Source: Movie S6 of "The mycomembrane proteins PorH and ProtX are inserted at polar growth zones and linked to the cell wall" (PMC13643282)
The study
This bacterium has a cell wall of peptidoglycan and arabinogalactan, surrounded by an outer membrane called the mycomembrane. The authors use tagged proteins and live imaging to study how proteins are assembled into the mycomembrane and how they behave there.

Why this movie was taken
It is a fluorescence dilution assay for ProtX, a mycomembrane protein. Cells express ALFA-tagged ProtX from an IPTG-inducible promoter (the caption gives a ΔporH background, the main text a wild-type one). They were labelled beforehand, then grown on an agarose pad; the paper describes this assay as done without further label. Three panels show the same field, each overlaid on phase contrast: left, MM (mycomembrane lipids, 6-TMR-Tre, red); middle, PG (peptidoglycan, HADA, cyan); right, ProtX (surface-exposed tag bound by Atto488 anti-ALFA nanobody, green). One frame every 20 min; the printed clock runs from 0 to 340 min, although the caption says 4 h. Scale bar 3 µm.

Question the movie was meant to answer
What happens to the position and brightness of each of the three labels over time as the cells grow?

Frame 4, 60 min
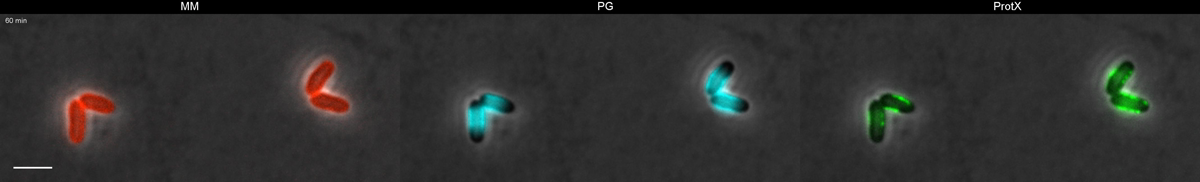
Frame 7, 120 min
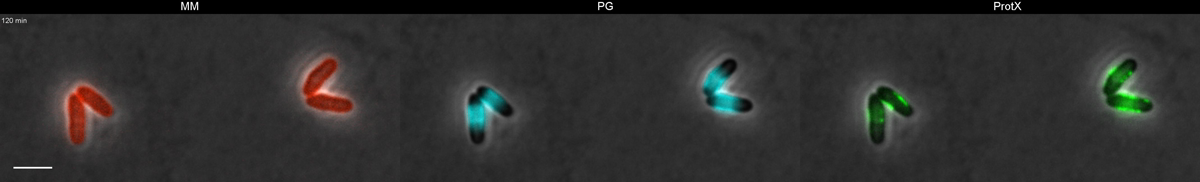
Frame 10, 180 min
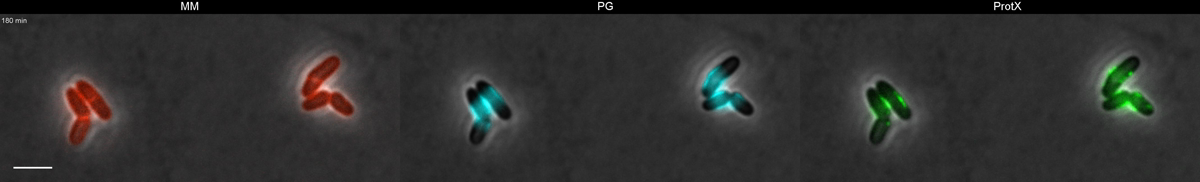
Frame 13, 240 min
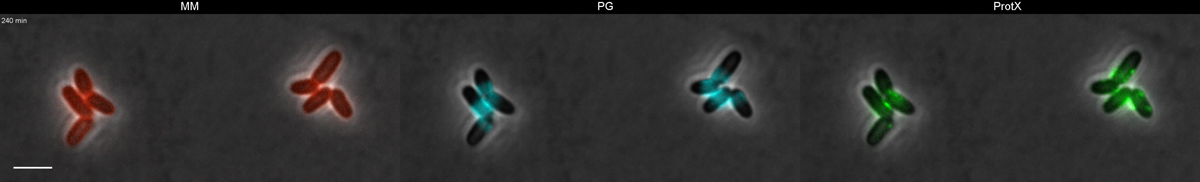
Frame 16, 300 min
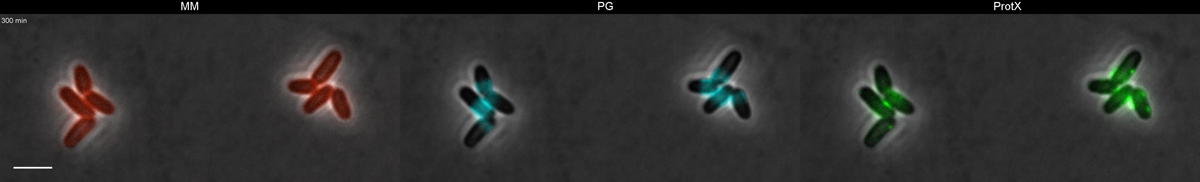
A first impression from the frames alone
Labelled lipid enters the septum before snapping while labelled ProtX forms no clear septal band. Seen: transverse lipid bands appear from 140 min, before each V-snap, and persist for at least 40 to 60 min in the two later dividers; no clear matching ProtX band forms, even where a focus lies at the septum. Known: the mycomembrane is fluid, and earlier metabolic-label work in this species described a septal mycomembrane forming before V-snapping, with peripheral peptidoglycan at the junction acting as a diffusion barrier that later becomes perforated. Inference: the route into the septum may pass lipids but not wall-associated or clustered proteins, so new poles would be born with inherited lipid and little old ProtX. The nanobody cannot show newly made ProtX, and two apposed membranes would double a weak lipid signal.

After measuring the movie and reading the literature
Septal line of old lipid, none of ProtX
Before snapping apart, four of four cells in this movie show a bright line of labelled outer-membrane lipid across the division site, while the older wall-anchored protein ProtX gains no matching line in the two cells where this can be judged well.

First, what did not hold. If septa took in no old ProtX, newly snapped poles should look empty of it. They do not: in the three cleanest daughters the new pole keeps 76-81% of the neighbouring ProtX signal, in a fourth 103%, and the others cannot be judged. Blur and touching neighbours add signal, but a ProtX-free pole is not shown. A septal gate cannot be tested with these movies.

What is seen is narrower. Corynebacterium builds a cross-wall, fills it with outer membrane, then snaps into a V. After removing the phase image, four of four dividing cells gain a lipid band 23-35% above the flanks before snapping; elsewhere in those cells the same measure never exceeds 9%. The band is clear at 140 min in one cell, 160 in two, 180 in the last, and lasts at least 40 and 60 min in the late dividers. In the two cells with even ProtX around the septum, ProtX changes by +0.01 and +0.03 while lipid gains 0.34 and 0.30. A ProtX band of the lipid's relative size, added artificially, would have been plain; a weak one could hide. The third cell's septum lies on a steep ProtX gradient. The fourth reads a rise of +0.34, which I judge to be an older side focus.

The likeliest explanation is anchoring. Old peptidoglycan, which cannot move, also gains no band (mean change 0.00). The authors' bleaching data show lipid refilling within seconds and ProtX hardly at all on the ordinary surface (Fig. S8B), and ProtX is recovered with the wall. Protein tied to old wall should not enter a septum of new wall, so no gate is needed. Doubling of two facing membranes probably brightens the lipid line. Sideways flow of old lipid, as opposed to recycled label, is inferred. These causes are untested in this movie.

One of five other movies repeats the pattern weakly, in one FRAP cell.

The paper reports the parts: fluid lipid, fixed proteins, mycolate flow before snapping, no septal band of newly exposed PorH. Its figure of this field, S8C, stops at 120 min, before the bands. The nearest opened work, PMC12337289, already showed in this species that an old S-layer protein does not spread and is missing from the division plane and fresh poles. What remains new is the same absence for old ProtX beside lipid, in two cells: an expected extension, of low interest.

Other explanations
1. A gate at the septal rim that passes lipid and stops proteins (first reader's idea), beyond anchoring: about 5%. For: the barrier described in the finding from earlier work. Against: ProtX also stays put on the open surface (Fig. S8B), so no gate is needed; it would take septal FRAP to test, which cannot be run here.
2. Two facing membranes double the signal: about 80% as a contributor to lipid brightness. It does not remove the contrast, since a mobile protein would double too.
3. Some old ProtX does enter, below detection: about 20%. For: A and B lack power, and new poles keep ProtX signal. Against: the injection test in C and D for a band proportional to lipid.
4. Label-related: the nanobody was bound before growth, so access is no issue for old ProtX, but it might hinder entry: about 5%. New ProtX is invisible here.
5. Leftover dye newly incorporated at the septum: about 15% as a contributor; cells were washed twice and total red signal only falls.

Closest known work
Nearest, opened: PMC12337289. Same species; old covalently labelled S-layer protein PS2 does not spread, and the division plane and freshly snapped poles lack it. Same kind of result by a covalent tag; differs in protein and has no lipid label alongside in the passages read. What is left as new: the same absence for old ProtX at the septum, directly beside lipid, in two cells.
PMC13643282, the source (opened): mobility, wall linkage, no new PorH band.
PMC12632848, its preprint (not opened).
PMC11912417 (not opened, abstract opening only): immobile outer membrane proteins in growing E. coli.
The source's ref. 55 was not found in PMC; known here only through the source's summary.

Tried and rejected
Came out against the stronger claim: the new-pole test found no ProtX-free caps; two of eight daughters could not be segmented and two are contaminated by neighbours. A first attempt at it failed with an error.
Rejected artefacts: panel misregistration; ProtX bleaching; phase bleed-through (subtracted; PG treated alike shows no band change); neighbour contact (bands cross C and D away from contacts). A's ProtX rise was put down to an old focus moving relative to my estimated pole; this is a judgement. PorH lines in the dilution movie lie largely along cell contacts and were not counted.
New ProtX before snapping in the assembly movie: one dim cell had broad mid-cell signal 1.23-1.47 times its mean with no rise before snapping at 62.5 min; suggestive only. Mid-cell PorH foci in the PorH assembly movie were not timed against snapping.
Not run because impossible here: septal FRAP, a covalent tag, a second-colour pulse.

